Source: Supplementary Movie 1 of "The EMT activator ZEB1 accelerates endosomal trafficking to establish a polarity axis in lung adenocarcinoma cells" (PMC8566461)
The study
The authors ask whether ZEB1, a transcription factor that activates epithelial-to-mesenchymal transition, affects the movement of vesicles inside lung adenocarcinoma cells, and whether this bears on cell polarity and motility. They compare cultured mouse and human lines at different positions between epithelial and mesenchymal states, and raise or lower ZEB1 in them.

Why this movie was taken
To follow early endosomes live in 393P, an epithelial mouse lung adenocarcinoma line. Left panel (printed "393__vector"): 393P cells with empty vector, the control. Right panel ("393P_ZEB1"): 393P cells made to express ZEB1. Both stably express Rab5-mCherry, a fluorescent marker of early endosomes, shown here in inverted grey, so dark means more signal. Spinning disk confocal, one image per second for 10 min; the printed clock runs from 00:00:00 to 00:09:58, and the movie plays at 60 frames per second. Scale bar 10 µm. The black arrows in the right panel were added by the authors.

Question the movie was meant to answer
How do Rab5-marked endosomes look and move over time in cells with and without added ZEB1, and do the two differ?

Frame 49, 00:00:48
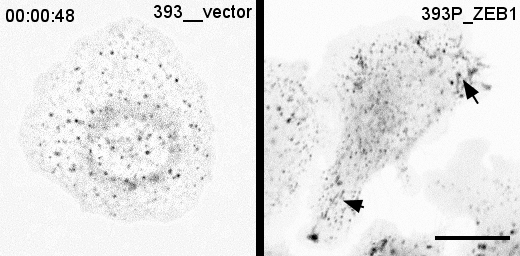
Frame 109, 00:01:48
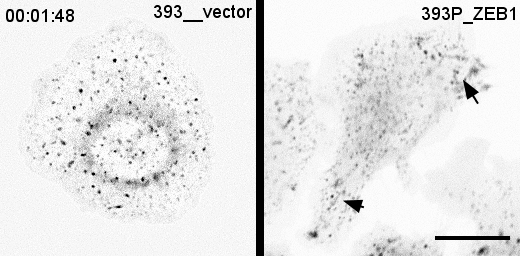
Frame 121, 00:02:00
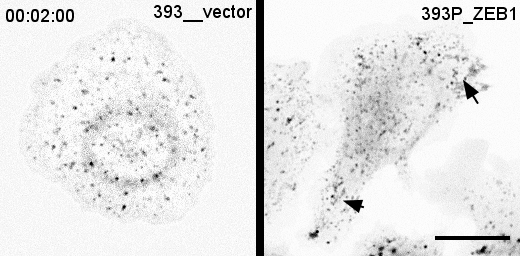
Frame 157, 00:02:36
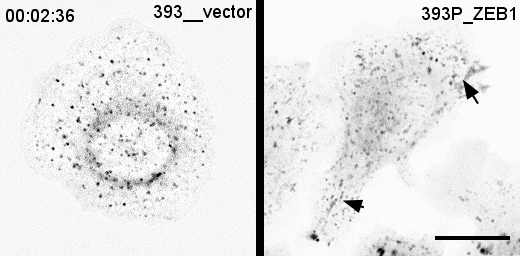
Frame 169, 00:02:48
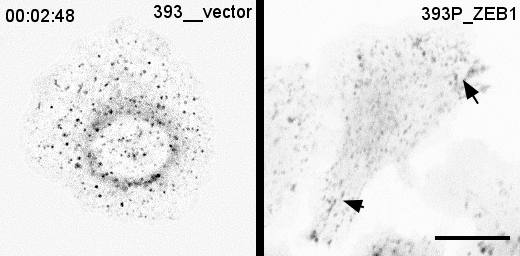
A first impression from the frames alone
The narrow-tip Rab5 pool is several bodies that part by about 1 µm and can rejoin, while the pool stays at the tip. Seen: the mass changes between band and compact spot (00:00:30 to 00:00:48). One body moves to the outer edge around 00:04:28. A body separates and rejoins around 00:08:48 to 00:09:08 and again at 00:09:43 to 00:09:58. No flow from the cell body visibly feeds the tip, and the thin sheet around it withdraws while the pool remains. Inference: repeated out-and-back movement fits endosomes on a short tether or in a small confined space more than a simple balance of arrivals and departures. A local cycle of uptake and recycling, for example of integrins, is possible. Established elsewhere: Rab5 endosomes carry integrins and can signal to Rac.

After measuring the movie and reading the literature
Endosome wanders at a retracting cell tip
At the narrow tip of one ZEB1-expressing lung cancer cell, a bright early endosome stood about 1 µm apart from a fuzzier Rab5 patch on three clear occasions and moved back over it twice, but it was no more confined than ordinary endosomes elsewhere in the movie.

This is one tip of one cell. Whether the behaviour depends on ZEB1, on adhesion or on cargo cannot be tested: the vector cell has no process, and the other two movies show neither Rab5 nor a tip. The one test of the tether idea that could be run came out against it.

The narrow process of the ZEB1 cell ends in a strong Rab5 accumulation. The first reader saw several bodies that part and rejoin while the pool stays. The pixels bear this out, with limits. Early on the mass is saturated and focus sags, so the band-to-spot change at 00:00:30-00:00:48 says little about body number. Later the structure is plain: a compact, endosome-like body beside a dimmer patch that follows the tip edge and runs into thin tubules and spikes. They part clearly three times, to 1.0-1.2 µm with a dark gap between, at frames 262-294, 530-544 and 582-595. They overlap again twice; the third return is incomplete when the movie ends. Between frames 346 and 481 the two mostly cannot be resolved, and the track has sudden jumps at 198 and 257. That the same body takes part each time is therefore an inference. The pool kept its share of the fading signal, 25% against 24% in the cell body, and outlasted the sheet around it. No bright stream feeds it, though faint tubules reach it and one endosome moved to the neighbouring edge.

A special tether is not needed. The body's displacement matches endosomes in the control cell and exceeds those in its own cell; most long-tracked endosomes elsewhere are as confined or more so, a comparison biased towards slow ones. A plateau in frames 255-572 would suit a restraint, but the movement is larger before and after, and a cell tip is itself a wall. Short-range wandering of Rab5 endosomes is published. Myosin VI tethering remains the main rival. An integrin cycle is speculation here.

The source paper shows what appears to be this cell, tip mass and tip tracks included, in Supplementary Fig. 2e but says nothing about the tip; Fig. 3j,k pools all vesicles. The nearest published result is ALFY on early endosomes gathering at the retracting edge.

Verdict: a real event, most likely ordinary endosome wandering in a small space. Photobleaching, paxillin and counts over many tips would decide.

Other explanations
1. Molecular tether, for example to cortical actin by myosin VI (about 15%). For: plateau in frames 255-572, the tracked peak never seen deeper in the process, published mechanism. Against: plateau is lost outside that stretch; mobility like vector endosomes; not more confined than others; no marker. 
2. Local uptake and recycling, for example integrins, as cause (about 5%). For: Rab5 endosomes carry integrins (introduction). Against: parting and overlap of a body is neither uptake nor fusion; no cargo imaged. 
3. Membrane fold or fibre stump for the whole pool (about 5% for the compact body; quite likely for the diffuse patch). For: patch follows the tip edge and spikes. Against: the body moves apart with a gap as deep as 0.11. 
4. Focus or saturation artefact (about 5%). For: frames 31-49, 165-180. Against: in the last two separations no tip pixels are saturated, and none coincides with a focus jump. 
5. Fast exchange hidden by steady total signal: not excluded. A constant ratio measures net amount only, and identity is uncertain over frames 346-481.

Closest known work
PMC8919339 (opened), nearest: ALFY structures, which colocalise with RAB5/EEA1 early endosomes, move live to the advancing and the retracting lagging edge. Same compartment and place; different marker and cell. Left as new: only the description of one body parting from and returning to a patch inside one tip. 
PMC5469940 (opened): myosin VI tethers RAB5/APPL1 endosomes to cortical actin; a mutant clusters them under filopodia. Gives a mechanism, not this event. 
PMC3167862 (opened): most GFP-Rab5 endosomes move only short distances with rests and rare long runs. Same behaviour, not at a process tip. 
PMC10641178 (abstract only): HPIP/RUFY3 with Rab5 in adhesion turnover; not testable here.

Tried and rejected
Band-to-spot change at frames 31-49 as evidence for several bodies: saturated, with a focus sag. Tip as unusually confined: controls say no. One body proven for 417 s: narrowed after finding jumps and unresolved stretches. Rejoining as fusion: only overlap below optical resolution. Constant tip/body ratio as proof of no exchange: net amount only. Numerical sheet withdrawal: bad background, not used. Gain 1.5 views hid the patch; replaced by a check. Other movies cannot test it. Searches 16, 17, 26, 27, 32-34 showed no paper on a Rab5 body shuttling at a process tip.

